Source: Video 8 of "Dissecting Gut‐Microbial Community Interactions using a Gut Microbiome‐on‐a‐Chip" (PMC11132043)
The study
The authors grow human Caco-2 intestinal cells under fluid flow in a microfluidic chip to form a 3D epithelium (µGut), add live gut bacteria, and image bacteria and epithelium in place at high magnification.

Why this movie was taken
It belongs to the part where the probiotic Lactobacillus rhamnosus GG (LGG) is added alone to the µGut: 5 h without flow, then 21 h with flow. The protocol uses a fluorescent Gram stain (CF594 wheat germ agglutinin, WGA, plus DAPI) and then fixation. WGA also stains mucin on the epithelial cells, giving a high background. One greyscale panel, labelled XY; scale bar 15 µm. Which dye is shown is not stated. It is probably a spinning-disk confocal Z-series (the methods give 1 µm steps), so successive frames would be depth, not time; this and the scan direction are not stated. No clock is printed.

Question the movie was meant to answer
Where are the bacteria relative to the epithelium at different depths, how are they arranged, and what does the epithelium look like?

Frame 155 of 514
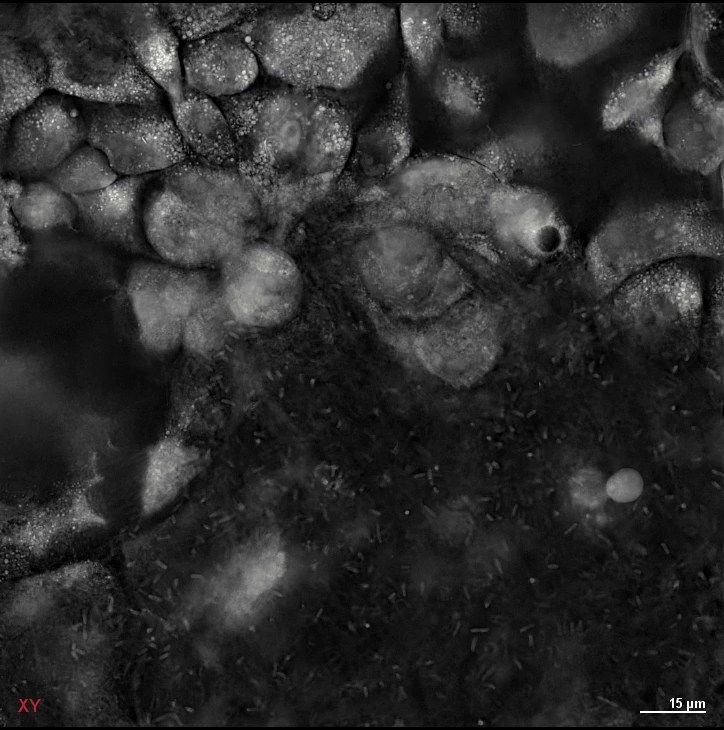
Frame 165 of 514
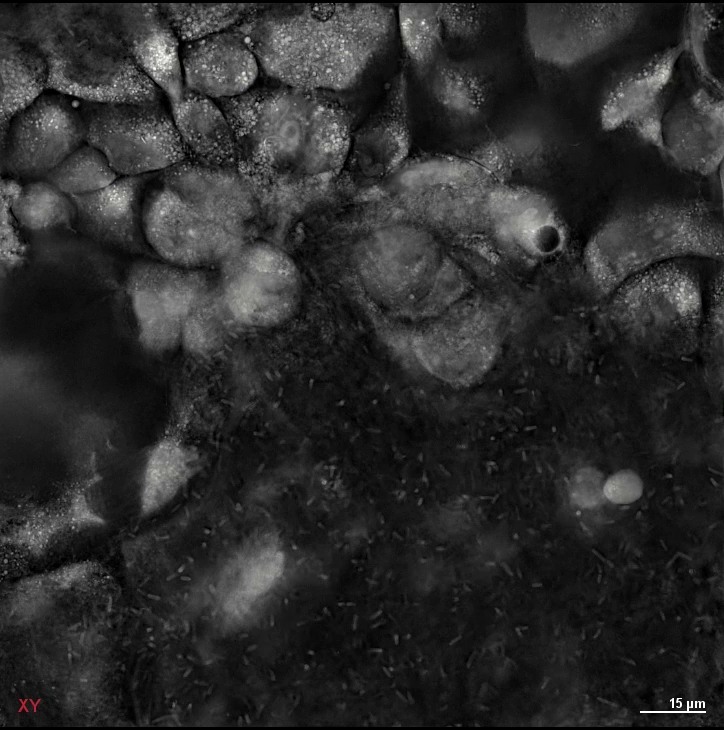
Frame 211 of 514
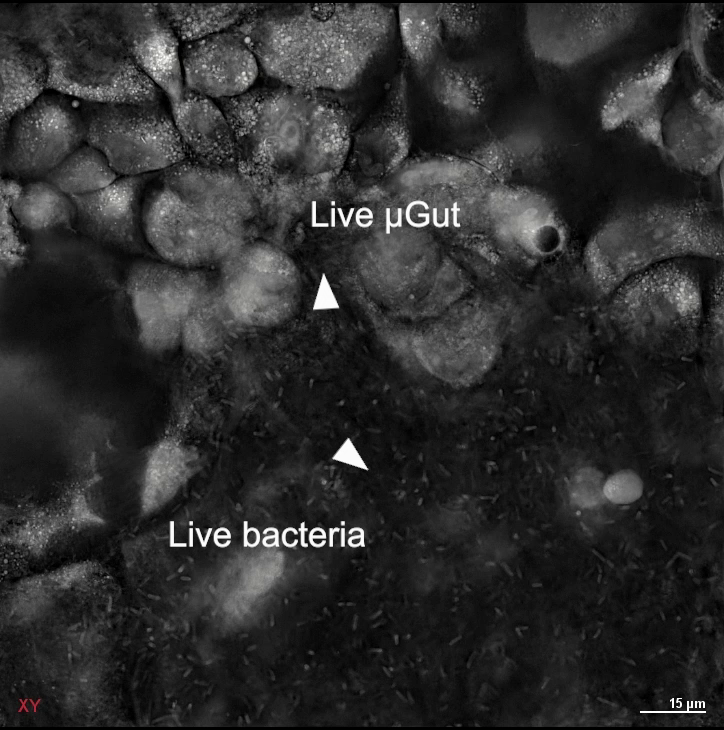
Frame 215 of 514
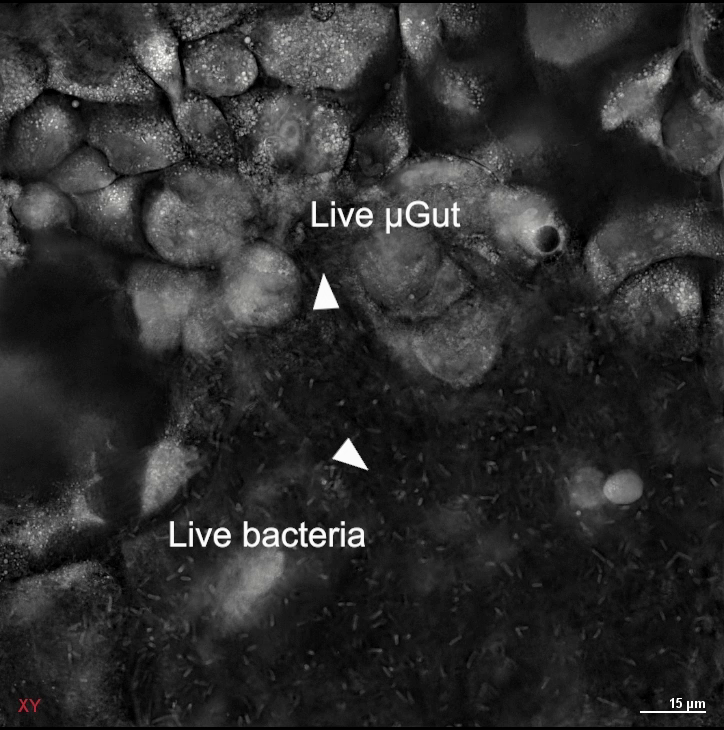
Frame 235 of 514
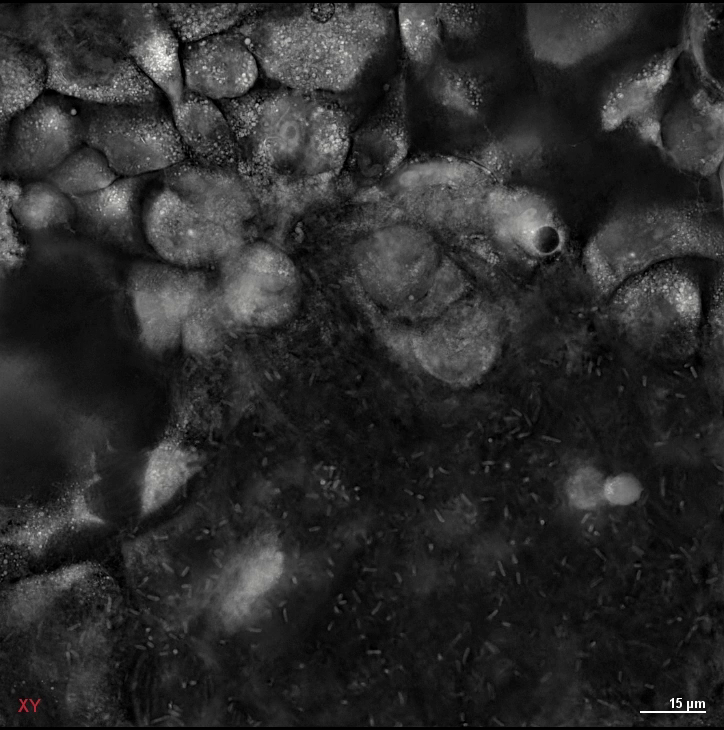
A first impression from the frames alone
The fold may be a wall between a bacterial lumen and a hollow, bacteria-free cavity under lifted epithelium. Seen: the two sides change in opposite ways through the series. The pocket begins rod-filled and cell-poor and ends over bordered floor cells, while the cobblestone layer behind the fold fades and gives way to broad dark space without clear rods. Smooth dark clefts bounded by curved cell margins continue along the wall. Known: Caco-2 monolayers can transport fluid and lift into fluid-filled domes. Inference: if the scan runs toward the substrate, the cobblestone cells roof a fluid-filled basal cavity, which would explain the missing bacteria without an active antimicrobial effect. Scan direction and basal identity are not shown.

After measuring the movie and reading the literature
Gut-cell wall separates bacteria from empty space
In one field of chip-grown human gut tissue, a wall of cells separates a space crowded with bacteria from a dark space with very few, which may be a cavity behind the cell layer, although which way is up is not recorded.

What is missing comes first: no marker, tracer or known scan direction exists for this movie, and none can be recovered from the files. My attempt to read direction from rod sharpness gave a flat result, and cell granularity was inconsistent. The cavity is therefore an inference from one field.

What is seen holds. A fold of cells separates a pocket crowded with rod-shaped bacteria from a dark space with few. The pocket was denser than both dark areas in 11 of 11 sampled planes: 33.7-48.1 rod-like objects per 1000 µm2 against 0-7.8, with the smallest ratio about 4. Some hits in the dark areas look like granules or threads, but they were not classified, so 'nearly free' is safer than 'free'. Artificial rods placed there were recovered at 38-56 of 60. The measured dark areas grew from 2732 to 4638 µm2 while the cell-free pocket shrank from 7021 to 2026 µm2. Columns on the pocket floor brightened with plane in 4 of 4; dark-side columns dimmed in 5 of 7 and brightened in 2. Reslices show several dark-side cells tapering away.

The best reading is a basolateral space, at about even odds. Clefts between cells open into the dark space without visible rods, as lateral spaces sealed near the lumen would, and beaded threads there resemble retraction fibres of a lifted sheet. These are judgements by eye, and the wall was not shown to be one continuous sheet.

Against it, the paper's comparable stacks appear to run bottom to top, which would turn the dark space into lumen. The spaces leave the field, so closure is unproven. A faint cell-sized blur that strengthens late in the upper area, hardly in the left one, favours a gap within layered tissue over a fluid dome. Fluid pumping and barrier function are untested.

The context needs correcting: the title card says 'Movie R1, real-time live imaging', while the LGG movie is Video 7. Species, dye and fixation are unknown. The passages read never refer to this movie or a cavity. Figures 1, 2, 3 and 5 were viewed; Figure 5g shows villi with partly dark interiors. Figures 4 and 6 were not opened.

The nearest paper opened, PMC10690596, describes fluid-filled domes without bacteria or flow. What remains is one possible new setting for a known structure, worth a luminal dextran test.

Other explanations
1. Reversed scan: the dark space is bacteria-poor lumen and the bacteria lie beneath overhanging tissue. Probability about 0.25. For: movies S3 and S5 appear to start at in-focus nuclei and move up; Figure 5e is ordered bottom to top. Against: clefts and threads face the dark side; rods fill a broad space in every sampled plane. Not excluded.

2. Dark space is part of the same lumen, shielded from flow, mucus-filled or not yet reached. Probability about 0.2. For: it runs off the image edges. Against: the change is abrupt across a thin wall; no rods seen in connecting clefts.

3. Optical or compression artefact. Probability about 0.05. Against: threads are sharp there and synthetic rods are recovered. For: compression smooths the faintest detail.

4. Active antibacterial exclusion: no evidence and not needed.

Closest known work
Nearest opened: PMC10690596. Same: a roof of epithelial cells over a fluid space between sheet and substrate, formed by apicobasal transport. Differs: micropatterned monolayers, no bacteria, no chip flow. Left as new, if the reading is right: such a space beside a bacteria-filled lumen in one field of a gut chip.

PMC11132043 (source, passages read): bacteria on the apical mucus of 3D Caco-2 tissue; no bacteria-free cavity found.

Abstracts only, not opened: PMC10329037 (pressurised curved epithelia); PMC11769796 (dome formation measured in Caco-2/HT29-MTX under orbital motion); PMC4696811 (basal-to-apical pressure stratifies MDCK and Caco-2).

That an intact epithelium keeps bacteria from its basal side is established knowledge.

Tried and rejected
- Rod width by depth for scan direction: 3.37-3.51 px, flat, uninformative.
- Granularity by depth as a microvilli cue: inconsistent (one dark-side cell 8.2 to 3.8 percent, another 4.6 up to 12.2 and then 8.2), so it does not support an apical face toward the first plane.
- Blur regression: the swap of first-plane to last-plane coefficients is expected from the method; only the slight late SD rise was used, and it is weak in the left area.
- Pocket plane-to-plane correlation (0.28 to 0.81): moving bacteria or more cell texture, not separable.
- Literature searches on gut-chip cavities, or on bacteria with domes, gave no match; titles and abstracts only, so absence is not shown.

